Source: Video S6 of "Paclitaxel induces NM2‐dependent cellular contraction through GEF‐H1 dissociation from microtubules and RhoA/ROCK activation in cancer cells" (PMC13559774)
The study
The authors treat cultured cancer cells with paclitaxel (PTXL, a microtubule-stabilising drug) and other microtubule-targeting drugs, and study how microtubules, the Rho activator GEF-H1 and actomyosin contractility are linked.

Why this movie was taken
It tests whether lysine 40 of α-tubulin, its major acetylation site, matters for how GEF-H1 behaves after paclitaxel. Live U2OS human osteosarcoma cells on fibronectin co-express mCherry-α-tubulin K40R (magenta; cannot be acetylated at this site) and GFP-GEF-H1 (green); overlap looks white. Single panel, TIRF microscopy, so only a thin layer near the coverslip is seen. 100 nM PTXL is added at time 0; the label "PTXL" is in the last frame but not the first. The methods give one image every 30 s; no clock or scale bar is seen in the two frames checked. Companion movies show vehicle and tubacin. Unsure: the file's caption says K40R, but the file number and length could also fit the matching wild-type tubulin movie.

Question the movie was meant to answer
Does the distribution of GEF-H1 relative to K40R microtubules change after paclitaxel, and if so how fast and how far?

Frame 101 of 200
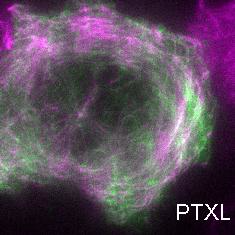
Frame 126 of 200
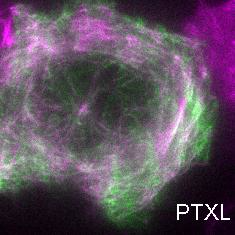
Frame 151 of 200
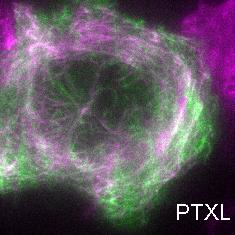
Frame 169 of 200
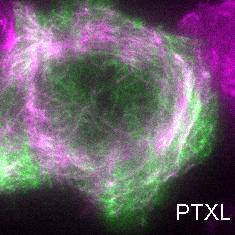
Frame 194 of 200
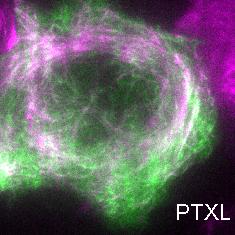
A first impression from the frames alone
Central spokes change from tubulin-dominated to GEF-H1-dominated, the opposite of simple release. In frames: before the drug the spokes beneath the cell centre are tubulin-dominated. Around frames 137-154, thin straight lines from the same hub are GEF-H1-rich with little tubulin. Known: GEF-H1 binds microtubules, and paclitaxel is reported elsewhere to loosen it. Inference: a central subset may retain or gain GEF-H1 while other microtubules lose relative contrast, or these polymers contain little mCherry-K40R tubulin. The added diffuse haze could tint the lines, but haze alone should not create narrow GEF-H1 lines.

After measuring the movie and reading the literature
One GEF-H1-rich microtubule, not a general spoke switch
After paclitaxel the thin central microtubules of this one cell look greener largely because the whole cell becomes greener in the imaged layer; one line stands out as rich in the Rho activator GEF-H1, and it still carries labelled tubulin.

The first reader saw central spokes pass from tubulin-dominated to GEF-H1-dominated and proposed that a subset keeps or gains GEF-H1 after paclitaxel. The colour change is measurable; the biological claim is not supported. Decisive tests (total-tubulin dye, depth, a second K40R + paclitaxel cell) cannot be run on these files.

Averaged under the cell centre, the ridge G/R ratio climbs from about 0.65 to 1.0. Tubulin does not vanish from the spokes. The whole cell greens by a similar factor, 0.62 to 0.97, while a neighbouring GFP-poor cell stays constant. Against their local surroundings the lines lose relative GEF-H1: median 1.16-1.39 before drug, 0.64-0.91 from frame 111 on. This fits incomplete release. One measurement speaks against a pure tint: relative to whole-cell greening, spokes first fall and then recover, and with the hub and green line left out they overshoot by some 20-40% between frames 131 and 170. A small late spoke-specific gain is therefore not excluded; spokes settling closer to the glass would look the same.

One line of 8-9 spokes is truly different. At about 135 degrees a narrow GEF-H1-rich filament emerges around frames 125-137 and reaches 20 green against 9 red at frames 149-154. Compression would hide such a difference, not create it. A tubulin peak lies at the same position, so it is probably a microtubule. A neighbour at 162 degrees remains tubulin-dominated. "Spokes switch" is one spoke on top of a general shift.

Such lines do not need paclitaxel. Lines with at least twice the cell's G/R number 13 of 72 in the K40R DMSO movie and 39 of 236 in the wild-type DMSO movie; they drop from 42 of 143 to 5 of 80 after paclitaxel in S3, though they are absent in K40R tubacin. In this cell, 4 of 5 pre-drug windows contain one. The simplest reading is ordinary microtubule variation plus movement into the TIRF layer, whose depth and azimuth were set separately per colour. These causes are inferred.

The source already reports slower, incomplete release from K40R microtubules and unequal binding. The nearest independent paper shows GEF-H1 avoiding acetylated and StableMARK-positive microtubules in U2OS cells and taxane release, and lattice states are known to coexist. What remains new is one late line in one cell. Fig. 8 was requested twice and is not available. Interest is low.

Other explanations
1. Real GEF-H1 gain or retention on a microtubule subset caused by paclitaxel, about 12%. For: late appearance; late rise of the spoke class relative to cell gain. Against: one distinct line; line ratios fall against local signal; green-rich lines fall in S3 and are common in DMSO.
2. Line poor in mCherry-K40R tubulin, rich in untagged tubulin, about 10% as main cause. For: its red is weaker than that of its neighbours. Against: a tubulin peak is present, and co-assembly from one mixed pool is expected (established knowledge). Not testable here.
3. Different TIRF depth or azimuth per colour, about 8% as main cause. For: penetration and azimuth were set separately per wavelength. Against: depth alone would hardly give over 2-fold on a bright line (inference). Not testable here.
4. Compression or display artefact, about 3%: chroma coupling would hide, not create, a colour difference.
5. Actin fibre carrying GEF-H1, about 2%: it points to the hub and has a tubulin peak. No actin label to test.

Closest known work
Nearest: PMC13751295, Nat Cell Biol 2026 (opened, parts): in U2OS, GFP-GEF-H1 binds most microtubules, is barely detected on acetylated or StableMARK-positive ones, and is released within 1 min by 10 uM paclitaxel; raised acetylation did not prevent binding. Same: unequal binding between microtubules, taxane release. Differs: untagged or wild-type tubulin and a 100-fold higher dose. What is left as new: one GEF-H1-rich line appearing late at 100 nM paclitaxel in one K40R cell.
PMC13559774 (opened, source): partial retention of GEF-H1 on K40R microtubules; no single-spoke analysis in the passages read.
PMC11471893, J Cell Biol 2024 (opened, parts): about a quarter of U2OS microtubules have expanded lattices, and Taxol expands all; a possible basis for mixed affinity.
PMC11519374 (abstract only): GEF-H1 release without microtubule loss; different trigger.

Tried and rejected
My first statement that spokes simply follow cell-wide gain was too strong: the time course dips to 0.75 and recovers, and without hub and green line it overshoots. Single-pixel colour was rejected because compression couples the channels. The automatic hub tracker failed before drug, so a smoothed hand-set path was used. Broad green bands at about 95 and 345 degrees are troughs beside red spokes. Two line detectors were run. The ridge-component count gave 1 segment in S6 interior at 141-160 and agreed on the S3 fall and on presence in DMSO. The segment-profile detector found one line at twice gain at 141-150 but missed it at 149-158 and 158-167, so it has limited sensitivity in S6; its counts are per window, not independent lines, and use a per-movie gain and pixel scale. An earlier script crashed.

